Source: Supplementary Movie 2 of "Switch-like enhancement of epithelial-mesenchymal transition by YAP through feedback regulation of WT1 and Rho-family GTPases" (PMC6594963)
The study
The authors grow sheets of MDCK cells (dog kidney epithelial line) inside a stencil, lift the stencil so the sheet can expand, and test how the fine texture of the surface under the cells affects the sheet. The textured surface is an array of parallel ridges (800 nm wide, 800 nm apart, 800 nm high) coated with matrix protein; flat surfaces serve as controls elsewhere in the study.

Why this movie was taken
It is part of the basic description of sheets on the ridged surface, comparing the cytoskeleton at two positions in the sheet. Green is labelled Actin; the methods list MDCK cells transfected with GFP-F-actin. Two panels: top, Margin (cells at the sheet edge); bottom, Submargin (cells further inside the sheet). Both are on ridges; the ridge direction is not marked in the frames. The printed clock runs from 5 to 115 min over 23 frames, about 5 min apart. Scale bar 10 µm.

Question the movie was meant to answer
How is actin arranged, and how does it behave over time, in cells at the edge and in cells further inside the sheet?

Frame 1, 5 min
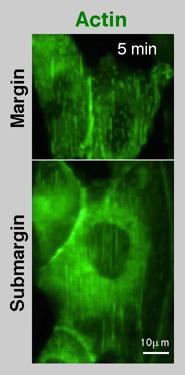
An MDCK sheet expands as a collective: cells pull on the matrix through basal actin bundles anchored at focal adhesions, push out actin-driven protrusions at free edges, and stay coupled through cadherin junctions backed by cortical actin. Ridges 800 nm wide offer adhesions narrow parallel tracks, and in many cell types this aligns stress fibres. The movie asks whether cells at the edge and further inside build the same actin architecture on these tracks, and how lasting it is.

At 5 min, cells in both positions already carry straight, parallel actin streaks, presumably along the unmarked ridges. Part of this striping could be cytoplasm moulded into the grooves rather than true bundles. The margin cells hold many short streaks and dots, share a strong actin-rich junction running nearly parallel to the streaks, and end in an irregular, ruffle-like border, probably protrusive. The central submarginal cell has more diffuse signal, either unpolymerised reporter or out-of-focus actin in a thicker cell body. Its nucleus excludes the reporter, and fine streaks cross that dark oval, most likely basal fibres beneath it. Its junction with a neighbour lies oblique to the streaks, so junctional actin follows the cell contact rather than the basal alignment. Dark surroundings may include untransfected neighbours. Dynamics cannot be judged yet.

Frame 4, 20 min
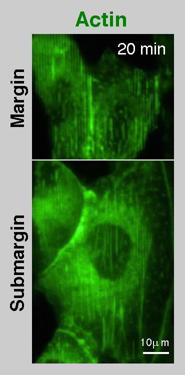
Cells at both positions keep their actin alignment while remodelling individual structures within minutes. In the margin cells, many short streaks appear, lengthen or vanish between time points, yet beneath the cell body every replacement runs the same way, as expected if adhesions repeatedly form along ridge tracks. Not all of them turn over: one streak beside the right cell's nucleus and one bundle along its outer side hold their tracks throughout. The ruffled corner shrinks to a faint remnant by 20 min, while that outer bundle, already present at 5 min, strengthens. Protrusion has paused there, and contraction may be reinforcing the edge. The shared junction straightens from a bow towards the streak axis, perhaps because tension along it rises, though cell movement could also do this. Finer striping at 20 min may partly reflect focus closer to the ridges.

The submarginal cell holds fibres beneath its nucleus throughout, whereas its streaks ahead of the nucleus are largely replaced, as they are at the margin cell's front. One streak near the junction shortens to a spot. The oblique junction thickens locally, with an actin-rich knob at its upper end by 20 min, and from 15 min the lower neighbour adds patchy actin in front of its curved border band. Submarginal actin is therefore also active.

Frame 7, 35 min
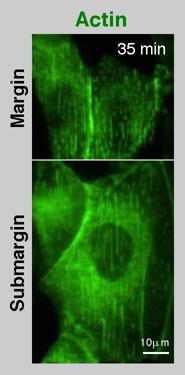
The submarginal cell spreads into the notch beside its oblique junction while its basal array persists. The actin-rich knob at the upper end shrinks by 25 min and is gone by 30 min, as brighter, actin-rich cytoplasm fills the notch and advances about 4 µm. The knob was therefore probably the first part of a cell border to ruffle into the notch, rather than a change confined to the contact. The filled border over the dark gap then settles into a smooth concave edge, which suggests tension along it. The broad, uneven junction narrows into a smoother, continuous band by 35 min. The fibres beneath the nucleus keep their places, and one remains recognisable throughout, so at least some basal bundles outlast 15 minutes.

The margin cells keep exchanging short streaks along the same axis, and many look more broken up by 35 min, although the streak beside the nucleus and the bundle on the outer side stay. Their shared junction persists but bends slightly, so its straightening was not lasting. A small curled protrusion reappears at the outer corner at 35 min, so that corner passes through protrusion–retraction cycles while the bundle behind it remains.

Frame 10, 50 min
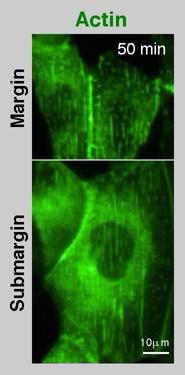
The margin cells now build actin across the common axis as well as along it, mainly at their contacts and free edges. The left cell develops a curved crosswise band at its front, where it faces a dimmer rounded area, probably a weakly labelled cell; the band strengthens steadily to 50 min and may be a contact or a contractile edge. At the right cell's outer corner the curled protrusion thins by 40 min. A compact, intense actin spot follows beside it at 45 min and becomes a short crosswise band reaching the corner by 50 min. This could be a new contact or protrusion from a neighbour beyond the view, or collapsed ruffle; its origin is hidden. A short spike also rises from the leading edge near the junction. The shared junction straightens again and gains a small side branch, so its shape fluctuates, probably with changing tension. Some basal streaks keep exchanging along the common axis, while those beside and beneath the nucleus hold.

The submarginal cell keeps its fibres beneath the nucleus, supporting a long-lived basal array there. Its oblique junction stays in place, but actin along it shifts: the middle part stands out less against the cytoplasm by 50 min, while the lower part becomes clearly brighter. The 40 min image is unusually crisp, so the apparent fading of fine streaks just after it is not evidence of disassembly.

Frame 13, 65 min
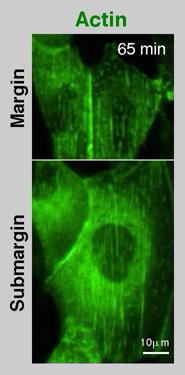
Junctional actin in the submarginal cells goes through a brief local pulse while the fibres beneath the nucleus hold. A spot brightens on the upper part of the oblique junction at 55 min, and at 60 min thick patches appear both level with the nucleus and lower down. By 65 min the lower patch has narrowed, but the one beside the nucleus remains. Local actin assembly or ruffling by one of the cells could produce this, and nothing shows whether the patches travelled or arose separately. The contact therefore remodels locally without losing its position. The longest fibre under the nucleus stays recognisable throughout, so its bundle outlasts the burst.

In the margin cells, the crosswise band at the outer corner breaks into a cluster of spots by 60–65 min; this could be a protrusion collapsing or reorganising, and the frames do not decide. The leading-edge spike is gone by 55 min, but the thin front ruffles again, with a bright spot on its border at 60 min and a small curl at its tip at 65 min. The shared junction's side branch shrinks to a knot, and the junction is now nearly straight. The left cell keeps its curved crosswise band. Short streaks exchange along the common axis, while the streaks beside and beneath the right cell's nucleus keep their tracks.

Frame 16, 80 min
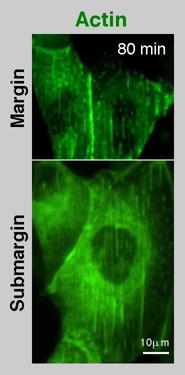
The outer corner of the margin cell extends sideways and carries actin along the common axis. The cluster of spots becomes continuous with the cell by 70 min, and by 75–80 min the corner is a pointed lobe holding several short, thick streaks parallel to the rest. The most prominent inner streak lies on the track of the bundle that previously lined the cell's outer side, while streaks outside and inside it are new. Probably the protrusion spread across ridges beyond the old edge bundle, then formed adhesions that follow further tracks. A small bulge on the side edge at 75 min is gone by 80 min, and a short rod rises at the tip of the thin front at 70 min and disappears. Streaks beside and beneath the nucleus and one near the leading edge stay in place throughout, so stable margin bundles accompany this protrusion. Changed contrast at 80 min makes fading there unreliable.

The submarginal cell keeps its fibres beneath the nucleus. Its oblique junction is no longer stationary: the lower part shifts about 3 µm along the streak axis by 80 min, as the neighbour gains ground and the cell's corner withdraws, and actin brightens at its free lower end. The lower neighbour's curved band becomes clearer as the patches in front of it weaken, so contacts and edges remain active.

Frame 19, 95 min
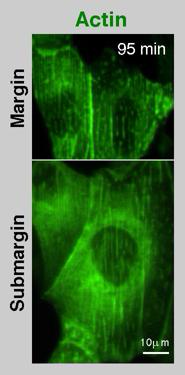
The margin cell now stabilises its new lobe, while protrusive activity shifts to the side edge behind it. One thick streak in the lobe keeps its place throughout, as expected if adhesions have anchored it, although the actin outside it becomes clumpier by 95 min. A small bulge forms on the previously smooth side edge at 85 min; by 90 min that bulge has flattened and the edge is ragged further back, then smoother again at 95 min. This could be one ruffle travelling rearward or two separate ones. The streak near the leading edge shortens and fades, but the one beside the nucleus and another across it persist, so margin bundles are probably longest-lived beneath the cell body.

In the submarginal cell, the actin at the junction's free lower end has largely dispersed by 85 min, and the contact becomes a thinner, straighter line, completing another transient pulse, while its lower part continues to shift along the streak axis. Fibres still cross beneath the nucleus, and the brightest keeps its track with little loss of contrast. In the lower neighbour, a patchy network builds in front of the curved band while the band itself stays, as expected if a ruffling border lies ahead of a more stable contractile arc, though the frames do not identify either.

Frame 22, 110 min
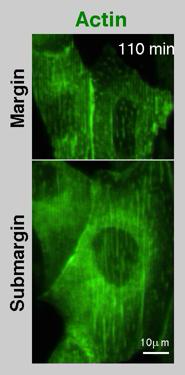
The margin cell keeps its basal tracks while its free side protrudes again. The thick streak in the lobe holds its position to 110 min, though dimmer, supporting the idea that adhesions anchor it. Behind it, a short streak on the side edge brightens from 100 to 105 min, then becomes a clump within a ragged outward bulge by 110 min, probably a new ruffle. The streak beside the nucleus lasts throughout. The thin front near the shared junction instead carries changing dots and short curved pieces, so its actin looks less ordered there, perhaps because adhesions are young; a faint spike at its tip at 100–105 min is gone by 110 min. The shared junction bows slightly again.

In the submarginal cell, the fibres beneath the nucleus persist, and the parallel streaks behind it keep their tracks while one of them brightens. Midway along its oblique junction, a spot at 100 min weakens, then a longer bright segment appears by 110 min, another local pulse. At the junction's upper end, bright cytoplasm draws back by several micrometres from the notch it had filled, so this border thins or retracts. The lower neighbour's network gathers into a compact patch at 105 min and weakens by 110 min, while its curved band remains behind it.

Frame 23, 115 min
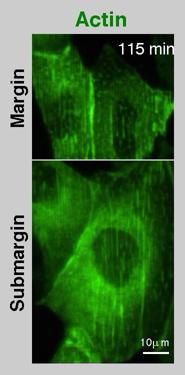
The submarginal cell lets another junctional actin pulse subside while its basal fibres stay on their tracks. The bright segment midway along the oblique junction dims within 5 min, the junction's lower end shifts about 2 µm further along the streak axis, and fine strands become visible near its upper end, perhaps folds or thin bundles at the contact. Fibres still cross beneath the nucleus. Behind it, two short streaks hold their positions while one brightens and thickens, perhaps by recruiting actin into an existing bundle, though focus could contribute. The lower neighbour brightens spots in front of its curved band, which keeps its line.

In the margin cell, the clumped actin on the free side resolves into short pieces mostly along the common axis, which suggests the ridges guide actin after protrusion. The streak beside the nucleus persists, and the left neighbour's crosswise band sharpens. Over the movie, both positions share aligned basal actin, and how long it lasts depends more on place within the cell than on position in the sheet: streaks beneath and beside the nucleus endure, while those towards the front are replaced within about 15 min in both. Free-edge ruffling is most evident at the margin, whereas the submarginal cells remodel contacts and borders. With so few cells, these contrasts are only suggestive.

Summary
MDCK cells in an expanding sheet combine a basal actin array, presumably anchored by adhesions on the ridges, with cortical actin at contacts and protrusive actin at free edges. From 5 to 115 min, cells at both positions kept straight, parallel basal streaks. Individual tracks lasted: one fibre beneath the submarginal nucleus, and one streak beside the margin cell's nucleus, stayed in place for the whole 110 min. Streaks towards the front of both cells were mostly replaced within about 15 min. At the margin, the outer corner ruffled, shrank by 20 min, protruded again at 35 min, broke into spots by 60–65 min and became a lobe with aligned streaks by 75–80 min, while the left cell built a curved crosswise band from about 35 min that persisted. The submarginal cell filled a notch beside its oblique junction between 20 and 35 min. That junction pulsed locally near 20, 60, 80 and 110 min, lost much of its contrast along its upper part, and changed from bowed to nearly straight as its lower part shifted about 12 µm along the streak axis, mainly by 35 min and after 70 min.

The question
The movie answers partly. Basal actin is arranged as parallel streaks at both positions, within a few degrees of one axis beneath the cell bodies. Lifetime follows place within the cell: 15-minute persistence was equal beneath the two nuclei and equally low towards the two fronts, so the movie does not show that margin fibres turn over faster. What differs is the surrounding activity, with ruffling free edges at the margin and changing contacts and borders further in. Alignment with the ridges is likely but unproven: ridge direction is unmarked, and a fine, regular striping about 1.2 µm apart runs along the same axis at both positions but is closer-spaced than the stated 1.6 µm ridge repeat. Grooves could stripe the cytoplasm. Few cells, 5-min sampling and no flat actin control prevent firm claims about position.

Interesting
First, protrusion at the margin is followed by aligned actin. The lobe's inner streak lies on the track of an edge bundle present since 5 min, but others beside it were new by 80 min, and side-edge clumps at 110 min resolved similarly by 115 min. In fibrosarcoma cells on aligned fibres, protrusion persistence follows adhesion lifetime, which depends on fibre orientation (PMC5662575). Confidence is moderate; image paxillin with actin every few seconds, on ridges and flat surfaces.

Second, the submarginal nucleus moved about 2 µm along and 2 µm across the streak axis while the fibre crossing it stayed put. The fibre is thus probably fixed to the substrate, and the nucleus slides over it; in wounded cultures, ventral stress fibres are likewise described as immobile while dorsal actin cables move the nucleus (PMC9120458). The junction's shift may belong to the same displacement. Confidence is moderate for the movement, low for its cause; image nuclei, E-cadherin and myosin II in three dimensions, and cut the junction by laser.

Third, the right margin cell's nuclear region was already narrow at 5 min, about 8 by 24 µm, and stayed nearly three times longer than wide, whereas the submarginal nucleus stayed rounder, at 1.2–1.5. Aligned actin might squeeze it, but one nucleus per position cannot show this. Confidence is low; track a nuclear marker in many cells while perturbing actomyosin.

